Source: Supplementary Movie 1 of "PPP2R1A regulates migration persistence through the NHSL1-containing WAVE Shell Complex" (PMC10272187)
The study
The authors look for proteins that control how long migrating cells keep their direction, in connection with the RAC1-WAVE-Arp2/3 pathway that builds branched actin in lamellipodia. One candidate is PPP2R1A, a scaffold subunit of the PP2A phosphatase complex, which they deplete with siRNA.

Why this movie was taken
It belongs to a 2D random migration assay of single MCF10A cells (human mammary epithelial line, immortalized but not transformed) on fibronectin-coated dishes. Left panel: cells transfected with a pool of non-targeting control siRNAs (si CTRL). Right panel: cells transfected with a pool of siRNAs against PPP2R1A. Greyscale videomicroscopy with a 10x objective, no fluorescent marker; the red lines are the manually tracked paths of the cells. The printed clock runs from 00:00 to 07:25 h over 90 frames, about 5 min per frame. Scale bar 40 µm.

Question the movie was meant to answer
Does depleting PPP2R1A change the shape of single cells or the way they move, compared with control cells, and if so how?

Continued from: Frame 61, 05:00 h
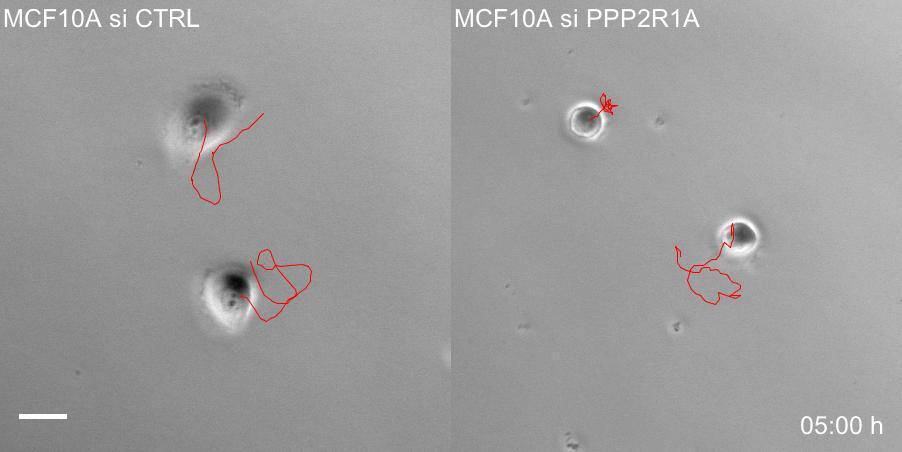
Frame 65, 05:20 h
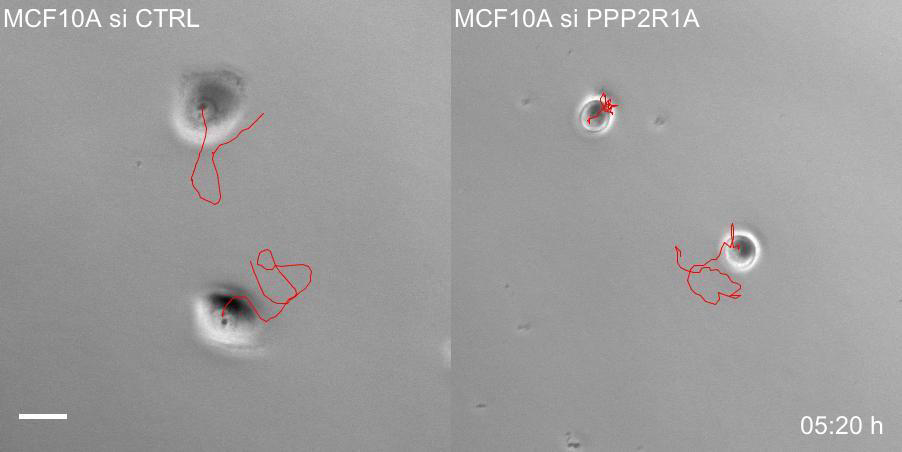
Both control cells consolidate one front, by different routes. The upper cell first keeps a thin margin on its former rear flank until 05:10, while ruffles broaden across the opposite side. It then withdraws that margin, regaining a smooth, curved rear by 05:20, and its nucleus creeps about 13 µm toward the ruffles. The stronger lamellipodium has probably suppressed its rival, with myosin tension pulling the rear in. The lower cell rotates its whole axis by very roughly a right angle: its straight, bright rear edge swings around the body, a thin margin extends along the flank opposite, and the nucleus curves about 20 µm behind it. This gradual turn needs no rounding or front collapse.

The lower PPP2R1A-depleted cell steps about 12 µm by 05:05, then flattens and throws out a ruffled projection at 05:10. This is gone by 05:15, leaving a round body and little further net movement. The cell can therefore make ruffles but still fails to stabilize them, although weak adhesion remains possible. The upper depleted cell drifts about 9 µm back toward its starting point.

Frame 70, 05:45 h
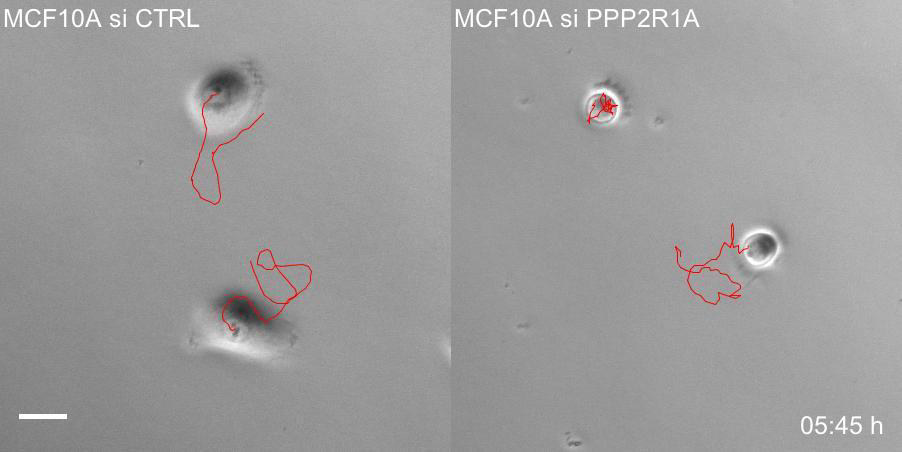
The upper control cell steers without losing its front: its ruffles pass around from the top to the adjoining flank, the smooth curved rear persists, and the nucleus bends after them by about 17 µm. A continuous Arp2/3-built lamellipodium that shifts its strongest site would produce this gentle turn. The lower control cell widens from about 60 to 90 µm as its margin spreads sideways. Small ruffles mark both ends by 05:45, and its nucleus advances about 15 µm but slows after 05:35, so two corners of one front may now be competing.

The lower PPP2R1A-depleted cell projects at 05:25, flattens into a ragged body at 05:30, rounds by 05:35, then extends finger-like projections at 05:40 that are mostly lost by 05:45. The body moves about 15 µm toward them, mainly after 05:35. Repeated protrusion on this side again suggests some directional memory; stability is what remains poor. The upper depleted cell drifts about 10 µm toward a flank where projections appear, vanish and return.

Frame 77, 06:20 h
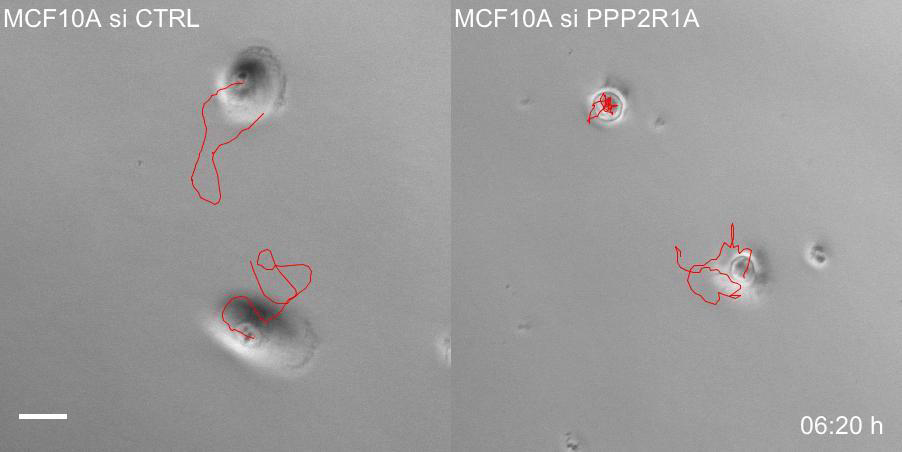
The upper control cell keeps one self-sustaining front for the whole interval. Its ruffles shift to the flank beside the earlier front, and the nucleus, slow until 05:55, follows about 22 µm in a smooth curve. A corner of the rear lags behind at 06:00 to 06:10, then pulls in, probably as adhesions release under myosin tension. The lower control cell settles its corner competition. One end stops ruffling and tapers, while the opposite end spreads a broad, ruffled lamellipodium. The nucleus lags behind that front, turning only about 12 µm toward it, and a bright, smooth edge is left along the trailing flank.

The lower PPP2R1A-depleted cell turns back, weakening my case for directional memory. Projections at 05:50 to 06:00 precede a move of about 20 µm to that side by 06:10, so one heading can last roughly 20 minutes. The cell is lumpy at 06:10 to 06:15 and flattens by 06:20 behind a ragged, broad skirt, its best spreading for some time. The upper depleted cell drifts about 7 µm and returns as its projections come and go.

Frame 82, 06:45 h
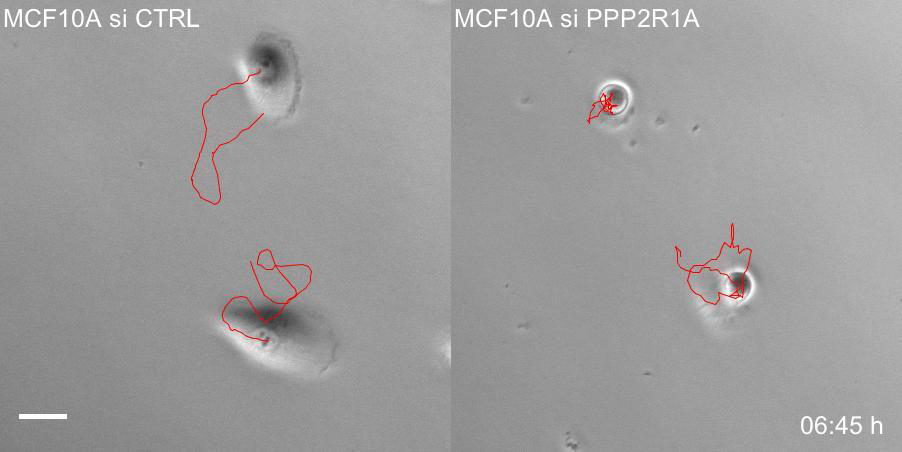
Both control cells keep protrusion and rear retraction aligned, so each holds one heading throughout. The upper cell's rear corner lags as a straight, taut edge at 06:25 to 06:30, then pulls in by 06:35, probably through adhesion release under myosin tension. Its ruffles extend along the entire leading flank, and the nucleus advances about 18 µm. The lower cell's broad, ruffling end advances about 17 µm and the nucleus follows by about 12 µm; its tapered rear pulls in more slowly, so the cell lengthens slightly without front competition.

The lower PPP2R1A-depleted cell again loses its skirt, rounding by 06:25. It moves about 30 µm by 06:35 toward projections on its leading side, turns lumpy and multi-lobed at 06:40, and comes back about 15 µm. It is round by 06:45 beside a new ragged skirt. Brief spreading therefore still alternates with collapse, through unstable protrusion or weak adhesion. The upper depleted cell drifts about 7 µm toward a recurring projection, then protrudes on the opposite flank.

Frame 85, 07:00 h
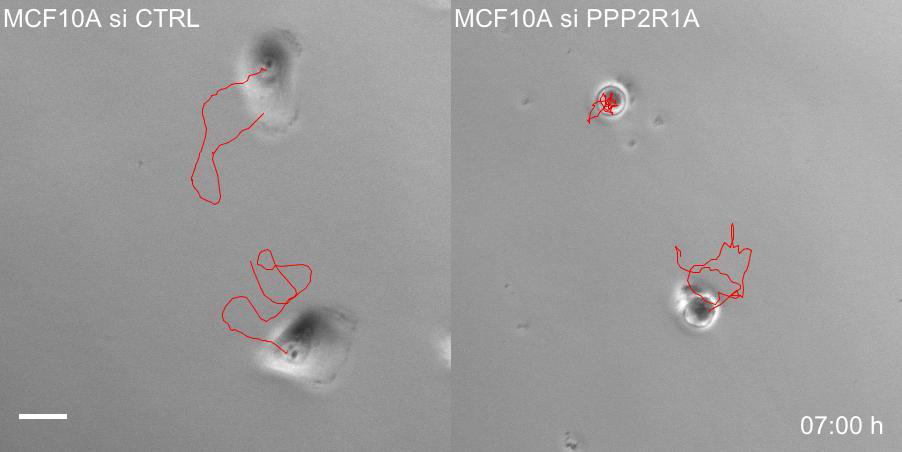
The lower control cell lets go of its rear while its lamellipodium keeps advancing. Its tapered tail holds until 06:50, then recoils about 40 µm by 07:00, and the nucleus speeds up over about 25 µm, probably as adhesions release under myosin tension. The cell shortens and broadens, with ruffles at both corners of its front and a straight rear edge. The upper control cell's single front begins to split: ruffles concentrate at both ends of the leading flank while the middle smooths. It lengthens by about 15 µm and its nucleus nearly stalls, so another tug-of-war may be starting.

The lower PPP2R1A-depleted cell travels nearly 40 µm toward its ragged skirt, in shrinking steps, so that skirt was a working front. It vanishes by 06:50, a new projection appears on an adjoining flank at 06:55, and by 07:00 the still-round body carries a ragged, ruffled fringe there. Depletion thus spares speed and brief runs, but protrusions remain short-lived. The upper depleted cell stays round and shifts only a few micrometres as its projections change sides.

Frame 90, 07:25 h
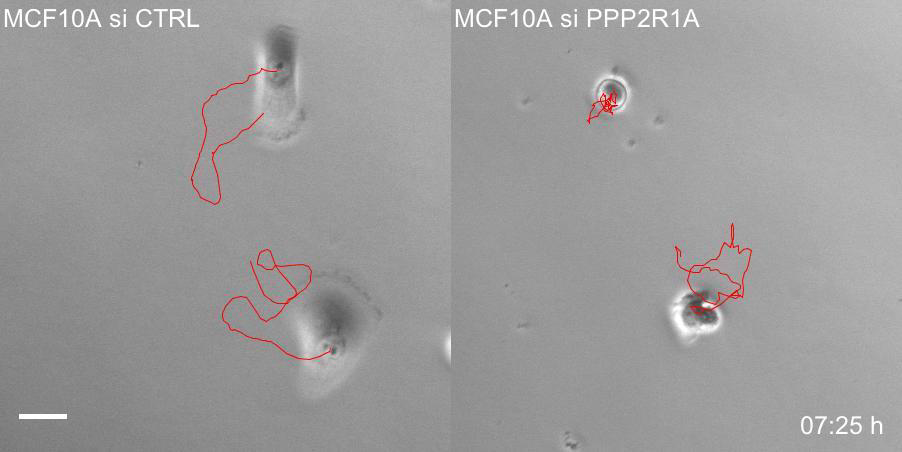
The lower control cell turns by sliding protrusion along one lamellipodium. Its ruffles fade at the lower corner and spread over the upper flank, reaching a broad arc by 07:25. The rear pulls in, and the nucleus follows about 35 µm in a smooth curve, slowing after 07:20. The upper control cell does enter another tug-of-war: it narrows to a band about 100 µm long, with ruffles at both ends and smooth sides, while its nucleus moves only about 9 µm.

The lower PPP2R1A-depleted cell steps about 10 µm toward each projection, but the front changes sides within 5 to 10 minutes, and it is lumpy again by 07:25. The upper depleted cell stays round and drifts about 7 µm.

Net displacement alone misleads, since the upper control ends only about 40 µm from its start. These few cells suggest depletion impairs spreading and front stability, shortening directional runs while sparing motility. Weak adhesion could contribute, and RAC1-WAVE activity was not measured here.

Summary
MCF10A cells migrate by pushing out a lamellipodium, generally built by RAC1-WAVE-Arp2/3 activity, while adhesion release and myosin contraction bring in the rear. The control cells stayed spread and turned mainly by sliding protrusion along an existing front (03:35-04:30, 05:20-06:45, 07:25). Their fronts were not permanent. The lower cell reversed at about 01:10-01:40, and rival fronts stretched cells to 95-100 µm until one end let go (upper cell 01:20-01:50 and 03:05-04:45; lower cell by 03:15). The controls touched from about 01:35 to 02:25, so that stretch is not purely single-cell behaviour.

The PPP2R1A-depleted cells were round and tall from 00:00, and their small projections usually vanished or changed sides within 5-10 minutes. The lower one still moved nearly 40 µm in some 15-30 minute intervals, on a jagged, looping path. It spread ragged skirts (03:15, 04:10, 06:20) but lost each one. The upper one stayed within roughly 30 µm of its start throughout.

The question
The movie answers partly. The shape difference is clear in these cells: controls are spread and polarized, whereas depleted cells are mostly round and poorly spread (00:00, 01:40, 05:20, 07:25). Movement also differs. Control tracks are smooth curves; depleted tracks are jagged, and one is tightly confined (03:35, 07:25). Depletion therefore seems to shorten directional runs by destabilizing the front, without abolishing motility. Speed is unsettled: the lower depleted cell's drawn path is about as long as those of the controls, while the upper one hardly travels. Two cells per condition, control contact and looping control paths prevent a measure of persistence.

The paper's companion movies support the reading. Other siRNA-depleted MCF10A cells and PPP2R1A knockout cells are also round and confined, and wild-type PPP2R1A put back into the knockout restores longer paths, so general poor health is unlikely to explain it. In cells carrying active RAC1 Q61L, depleted cells are spread, ruffle broadly and travel. Fibronectin adhesion is therefore not simply lost, and too little RAC1 output is probably part of the defect. Nothing in this movie reports RAC1, WAVE or Arp2/3 activity. PPP2R1A is also described as a partner of an NHSL1-containing WAVE shell complex [PMC13578402], so its role need not run only through PP2A's other targets.

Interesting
Control cells often move in bursts after tail recoil (01:50, 04:45-05:00, 07:00). Stored tension may drive the nucleus forward and help choose the front. I am fairly confident of the sequence, less of the cause. Traction force microscopy, or laser cutting of the tail with and without blebbistatin, would test it.

The lower depleted cell alternates between round, lumpy and briefly flattened states (02:50, 04:00-04:10, 05:30, 06:10-06:45, 07:25). It may be switching between blebs and actin-driven protrusion; my confidence is low at this magnification. High-magnification imaging of F-actin and membrane, with myosin or Arp2/3 inhibition and a paxillin marker for adhesion, would show which fails.

Both depleted cells stay largely round for over seven hours, and neither visibly divides. PP2A is known to act in mitosis, but a simple mitotic arrest fits poorly: both cells keep protruding, the lower one crawls, and knockout cells that could be grown as a line are just as round. A slower cell cycle remains possible, since branched actin and migration persistence are linked to G1 length in mammary epithelial cells [PMC6796858]. A histone or cell-cycle reporter followed through division would test it.

